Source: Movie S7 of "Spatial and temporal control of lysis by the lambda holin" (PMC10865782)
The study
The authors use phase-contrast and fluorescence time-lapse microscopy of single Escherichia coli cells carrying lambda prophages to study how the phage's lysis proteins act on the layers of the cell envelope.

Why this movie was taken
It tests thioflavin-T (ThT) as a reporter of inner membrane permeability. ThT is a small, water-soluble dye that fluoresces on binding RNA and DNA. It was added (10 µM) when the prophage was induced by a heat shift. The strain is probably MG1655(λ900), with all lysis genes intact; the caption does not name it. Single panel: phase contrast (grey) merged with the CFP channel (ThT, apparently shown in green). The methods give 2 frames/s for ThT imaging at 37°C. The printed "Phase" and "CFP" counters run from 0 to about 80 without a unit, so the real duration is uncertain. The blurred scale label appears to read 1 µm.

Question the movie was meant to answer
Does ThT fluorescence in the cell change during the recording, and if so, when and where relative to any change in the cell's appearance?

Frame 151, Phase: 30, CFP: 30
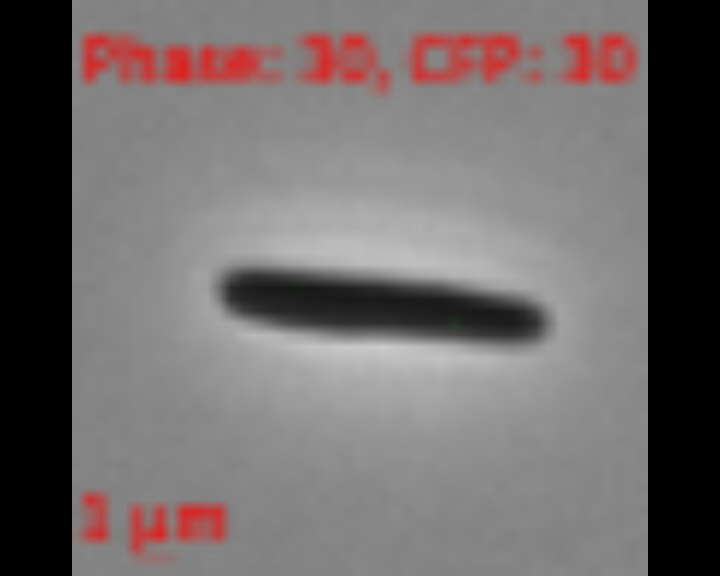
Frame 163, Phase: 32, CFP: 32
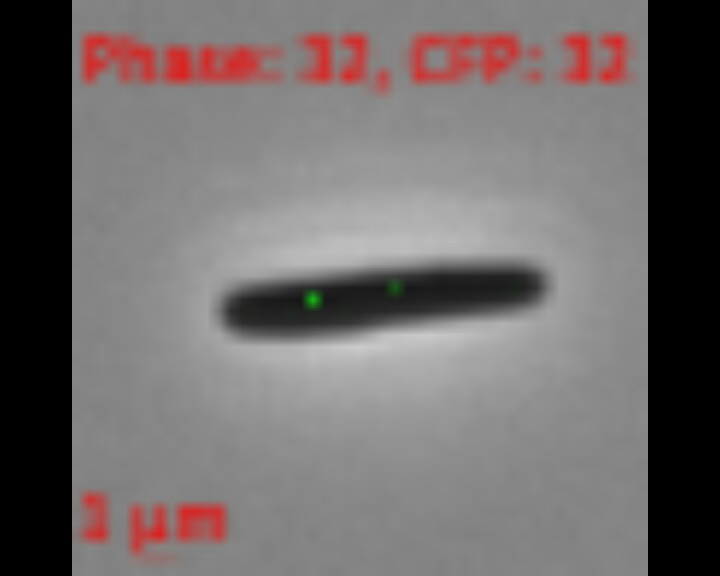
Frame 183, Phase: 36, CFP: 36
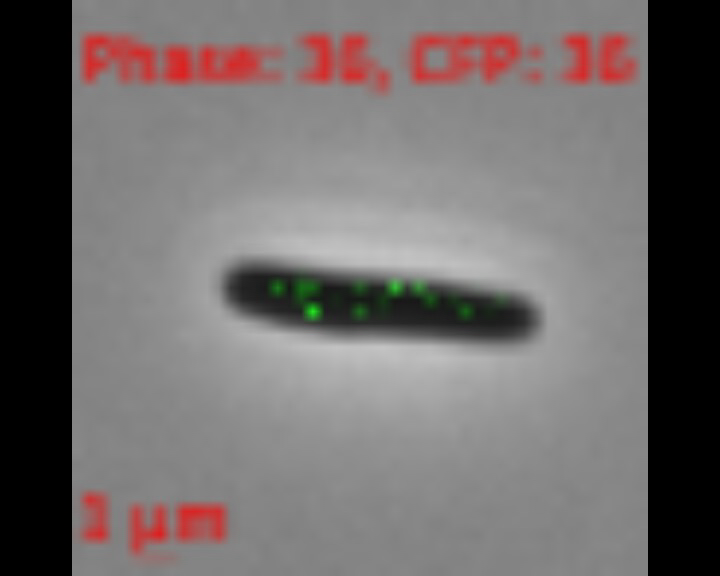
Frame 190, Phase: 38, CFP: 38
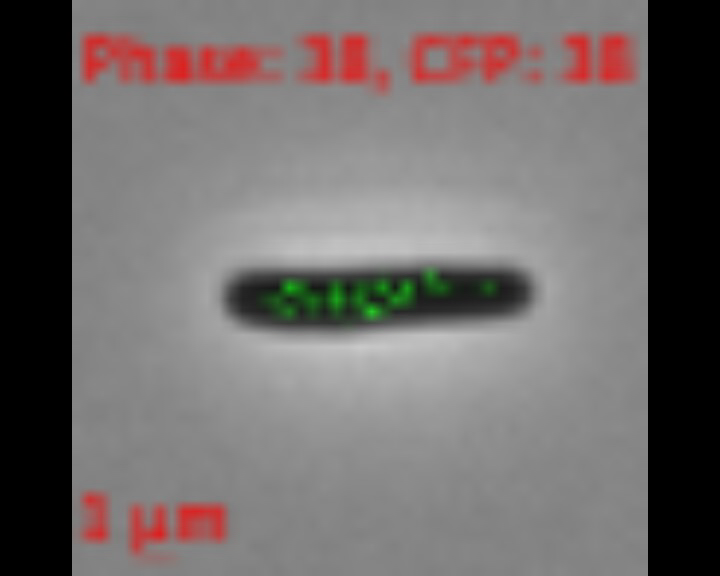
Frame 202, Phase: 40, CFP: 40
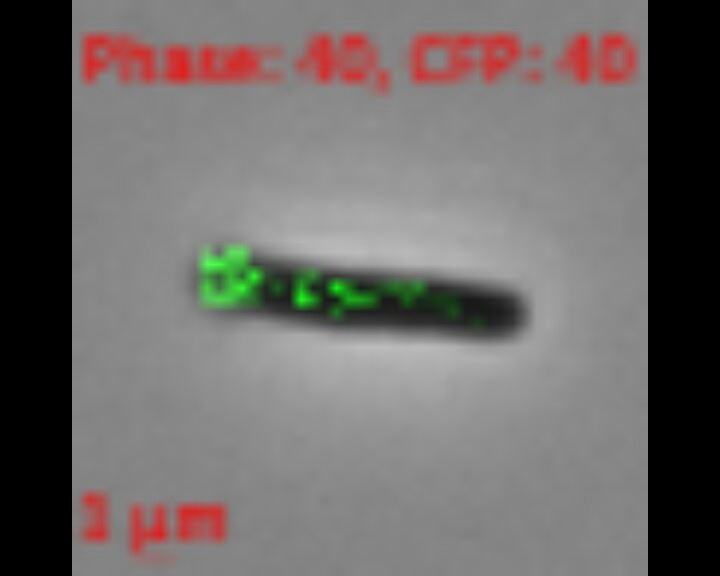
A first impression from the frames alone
ThT becomes sustained inside a still-dark, closed rod, just before shape change and well before rupture. Seen: isolated specks from about 27, sustained signal from about 31-32, patches along most of the rod by 36-38, polar rupture late in 40. The signal shifts position and shows no front moving from a pole. Inference: the inner membrane becomes permeable to a small dye while bulk cytoplasm stays in and the wall still holds. This would resolve membrane opening, wall weakening and rupture as separate steps in one cell. A gradual rise over several counter units is slower than a micron-scale hole alone would suggest, so the outer membrane, dye binding or progressive hole opening may set the rate. The display threshold and a potential-driven change in uptake of the cationic dye remain alternatives.

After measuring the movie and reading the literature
Dye enters phage-infected cell seconds before bursting
In the one intact-phage cell filmed, the inside began to glow with a DNA- and RNA-binding dye about ten seconds before the cell burst, while it still looked dark and closed, which is the result the source paper reports and plots for many cells.

When phage lambda ends its cycle, holin opens the inner membrane, endolysin cuts the wall and spanins breach the outer membrane. The finding says that a small nucleic-acid dye, ThT, lights up a still-dark, closed rod before it bursts. It is confirmed in the one wild type cell available (1 of 1). What cannot be tested here comes first: no uncoupler control, raw CFP frames or holin-null movie is available, so the mechanism is inferred.

Green stays at the display floor through frame 134, flickers from 26.8 s, is sustained from about 30 s despite one blank frame at 31.4 s, and grows steeply until the left pole bursts at 40.2 s. The phase image gives no hint of lost cytoplasm before that. No frames are repeated, and the background is flat. The moving specks do not persist between frames and look like noise crossing a display cut-off. The true start may therefore be earlier, and entry kinetics cannot be read.

Two sibling cells fit. The spanin mutant (1 of 1) shows the slow rise and shape conversion without a burst. The cell without holin (1 of 1) stays blank until its blowout frame, although it shortens by about 10% first; its blankness is partly a clipped display, but the published trace is flat too. This argues against light or shrinkage. It does not separate holes from holin-caused potential loss, which the paper places some 19 s before lysis. In E. coli, uncoupler is reported to drive ThT signal out, so simple depolarisation predicts the wrong direction, but failed export is not excluded.

Three cleanly separate steps are only partly supported. Sustained dye precedes 2% shortening by about 6 s in both cells with holin, yet fitted onsets overlap or reverse. Shortening reaches 12% before rupture, overlapping the dye rise. Rupture alone is clearly later.

The main claim is in the source paper: 13 s (SD 5.3, n=27) before blowout, 10.3 s (n=15) before shape conversion, and signal only at blowout with secreted endolysin. Fig. 7C plots it and Fig. 8 draws it. My 10-13 s agrees.

The only leftover is shortening of the wild type rod, seen in one cell, not repeated in the phase-only cell (1-3%), and present without dye in S9. It is weak. I score the finding as sound but already reported.

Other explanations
1) Depolarisation, or failure of energy-driven dye export, before holes form (about 15%). For: ThT is used as a potential dye in E. coli (PMC11928028); the paper puts potential loss about 19 s before lysis, so order does not exclude it; a search for uncoupler words found no ThT uncoupler control. The S9 cell lacks holin, so it lacks holin-caused depolarisation as well as holes and does not separate the two. Against: uncoupler gave rapid efflux in that E. coli study, the opposite direction; the rise continues up to rupture. 2) Display threshold creates the apparent onset: it surely shifts the onset, but is unlikely to make the rise. For: floor near zero, blank frames after onset, uncorrelated specks. Against: tens-fold growth from 32 to 40 s; Fig. 7C plots a matching rise in intensity. 3) Shrinkage concentrating signal (under 2%): projected area changes by only about 3% by the main threshold, up to about 5% by the strictest. 4) Light stress (under 3%): no pre-blowout rise in 1 of 1 S9 cell. 5) Focus change: background flat at 140-141 until rupture, though a small darkening and widening near frames 111-130 was seen, before the dye.

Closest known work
PMC10865782 (opened), the source paper: same movie, same claim, more cells, genetic controls. Left over: only the measured shortening of one wild type rod during the ThT rise. PMC11928028 (opened, passages): ThT in single E. coli as a potential dye, CCCP control; no phage. PMC12162936 (opened, passages): T4 holin makes E. coli propidium-positive (67% against 1.3% for a truncated holin); same idea of holin-dependent dye entry, endpoint staining, no timing to rupture. PMC9842612 (opening only, not opened): impermeant DNA dye reports phage lysis.

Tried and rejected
Moving ThT clusters: residual patterns have no lag correlation. Dye front from one pole: not seen, profile broad and weakest at the poles; in S8 green gathers at a pole around frames 78-80, so this is not claimed for other cells. Ordering ThT and shape by fitted onset: results change with the transform. Entry kinetics from doubling time (about 1.2 s): display clipped. First S1 segmentation caught a printed digit and was redone with a crop. Shortening as a general wild type feature: not repeated in S1.

